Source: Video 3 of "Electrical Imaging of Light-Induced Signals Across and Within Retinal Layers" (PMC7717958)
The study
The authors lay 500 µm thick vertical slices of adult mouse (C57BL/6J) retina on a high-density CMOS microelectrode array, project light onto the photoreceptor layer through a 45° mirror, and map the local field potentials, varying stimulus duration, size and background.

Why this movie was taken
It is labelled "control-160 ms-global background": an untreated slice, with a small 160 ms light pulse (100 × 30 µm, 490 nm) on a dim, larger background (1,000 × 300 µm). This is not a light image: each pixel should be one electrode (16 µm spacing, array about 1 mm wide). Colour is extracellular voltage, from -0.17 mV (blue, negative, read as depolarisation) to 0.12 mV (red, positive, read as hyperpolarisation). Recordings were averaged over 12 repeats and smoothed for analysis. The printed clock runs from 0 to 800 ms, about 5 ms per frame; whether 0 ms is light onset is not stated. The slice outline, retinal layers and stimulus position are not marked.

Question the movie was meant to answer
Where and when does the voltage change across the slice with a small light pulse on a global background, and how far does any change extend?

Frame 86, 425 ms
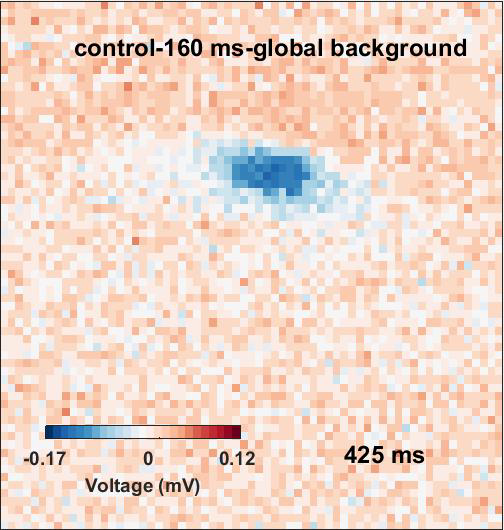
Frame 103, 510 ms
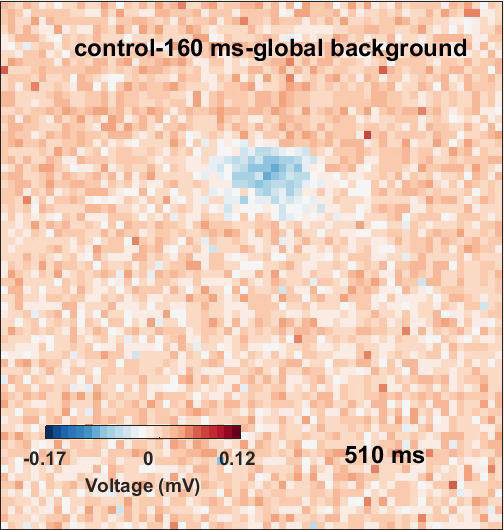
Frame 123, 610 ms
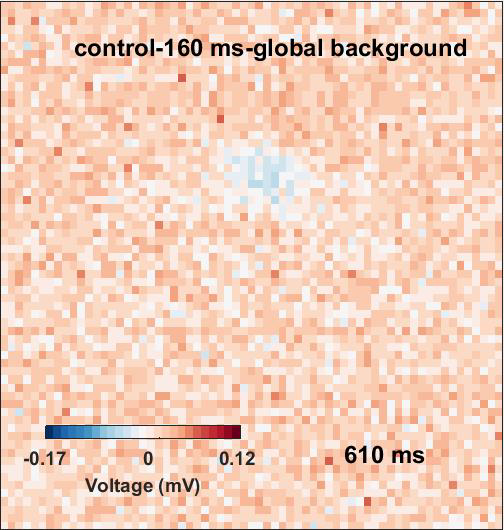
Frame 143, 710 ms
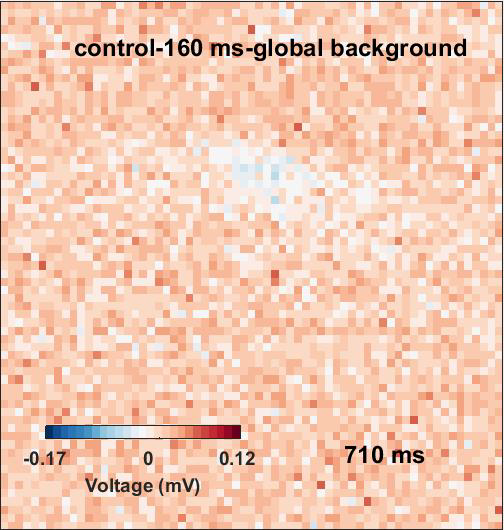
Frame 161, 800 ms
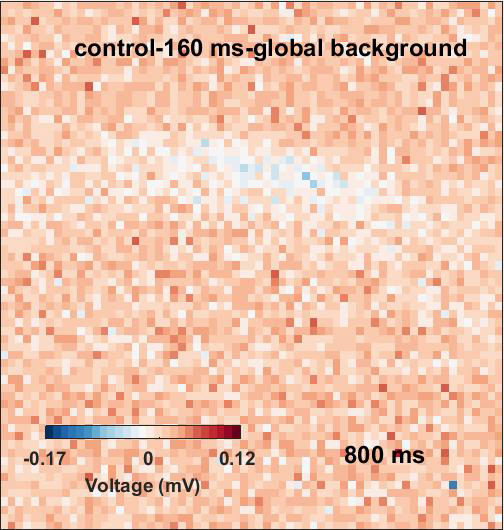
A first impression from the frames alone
A weak inward current returns along the layer about 0.5 s after the pulse, while the core stays level. Seen: the flanks were back at background by 610 ms. From about 680 ms they turn slightly negative again, reaching about -0.01 to -0.02 mV by 800 ms as a patchy band roughly 600 µm long, while the old core stays near -0.027 mV. Tissue off the layer drifts positive, so common drift has the wrong sign. Known: a residual rod tail should be largest under the pulse and should shrink. Inference: a second, broader source is active. Candidates are delayed amacrine or OFF bipolar current, relief of lateral inhibition, re-release of glutamate at cone or rod terminals, or a light-adaptation rebound under the global background.

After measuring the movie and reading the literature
A second late voltage dip along the retina
In two of six movies, about half a second after a brief spot of light, the retinal layer beside the spot, having almost finished responding, slowly turns slightly negative again over several hundred micrometres; the cause is untested.

Not testable here: single repeats, trials without a pulse, drugs, times after 800 ms, or a second wild-type slice. What follows describes an event; its cause is open.

The reader reported that retina beside the spot, having recovered, becomes slightly negative again. It does, in 2 of 6 movies. In the main movie the flanks fell 4.5 and 7.8 µV between 590-635 and 745-795 ms, while off-layer electrodes rose about 8 µV. The relative change is -14.1 µV, against -0.9 to +2.3 in off-layer arcs; raw colours in two halves of the electrodes agree. The turn is near 610 ms. Much of the apparent size comes from the rising reference, and the absolute fall is clear from about -544 to 352 µm only.

Video 2, on a local background, is the strongest support. Its reference hardly moves, yet both flanks fall 13-15 µV with the same turning time. Drift is not the whole story and a global background is not required. In Video 1, after a 10 ms pulse, the core recovers to -3.7 µV and then falls to -19.4, while its flanks show nothing above the null. One late component riding on a decaying primary response would explain a level core in the main movie, but that is inference; a flank-only source is not excluded.

Several measurements go the other way. The full-field movie only recovers, +17.4 µV, though a large primary response could hide a dip. The two knockout movies do not exceed their null arcs, and one flank in each rises. Fig 2A and 2E show no clear second dip, nor does the 320 ms trace in Fig 3E. The wild-type movies look like one slice.

The paper does not discuss the event, but Fig 3E plots a late fall at one core electrode after short pulses. No flank trace appears in the figures I opened; Figs 5 and 7 were read as captions only. A negative dip after the b-wave, sensitive to L-AP4 and of undetermined origin, is reported in flat-mounted mouse retina (PMC4969741). What is left as new is the spread along the layer.

The baseline is the 200 ms before light with pulses 1 s apart, so true zero is uncertain; this adds a constant and cannot make a trace turn. Rod tail alone and a rebound requiring the global background are rejected. Delayed photoreceptor or OFF-pathway recovery, glial current and amacrine mechanisms all remain. The event is real but small, partly plotted already, and unexplained.

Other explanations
1. Common drift or reference shift. For: main-movie reference rises about 8 µV. Against: flanks also fall in absolute terms; Video 2 falls 13-15 µV with reference +0.9. About 0.05 as full cause.
2. Colour scale, clipping, decoding. Against: seen in raw RGB and both checkerboard halves. About 0.02.
3. A few odd repeats or spontaneous activity. Cannot be tested, averages only. Against: similar timing in main, Video 2, Video 1 core and Fig 3E. About 0.1.
4. Baseline contamination by the previous pulse: 200 ms baseline, 1 s spacing; core about +15 µV at clock 0-15 ms. Adds a constant, cannot create a turn; leaves true rest unknown.
5. Late stray light or a stimulus change. Untested. The slow ramp and core focus in Video 1 fit poorly. About 0.03.
6. Residual rod tail alone: a shrinking centred tail cannot turn flanks back. Rejected as sole cause; rod involvement is not.
7. Adaptation needing the global background: Video 2 shows the same size on a local background. Rejected as a requirement.
8. OFF response locked to light offset: turns at 545 ms (10 ms pulse, core) and 610 ms (160 ms, flank) differ by less than the 150 ms offset difference, but sites differ and the turning time also depends on the primary decay. Not excluded.

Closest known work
Nearest opened: PMC7717958 (source). Same recordings; Fig 3E plots the late fall at the core, not discussed. Left as new: its spread along the flanks.

Nearest outside, opened by passages: PMC4969741, flat-mount mouse micro-ERG. A small negative dip after the b-wave, removed by L-AP4, origin undetermined, assumed third-order neurons; OFF component blocked by PDA. Same: small late negativity after the ON response on an array. Different: flat mount, no map along a layer; timing and polarity not compared.

PMC5703729 (opened by passages): mouse rods regain responses in bright light, so rods are not excluded here; no such band in the passages seen.
PMC9719241 (abstract passage): negative OFF response in rodents and dogs, corneal ERG.
Not opened: PMC4758270, PMC10769003. Searches cover titles and abstracts only.

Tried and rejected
Off-layer medians: colour levels quantise them into plateaus, so means were used (27). Raw red-minus-blue was run as an independent check (36); it is not monotonic in dark blue, so Video 4 flanks are judged from decoded values. Knockout movies: flank change -3.6 (Video 5, null -3.8 to 1.0) and -2.2 µV (Video 6, null -0.5 to 12.2); no gap-junction claim. Video 1 flanks: not counted. Correction to my first draft: it mentioned an earlier noisy nearest-colour decode; no such run was made. Its extent range (-9 to -17 µV) is corrected to -8.5 to -17.4, its claim of timing set by pulse onset is withdrawn as untested, and a depth difference between late band and residue is not claimed.

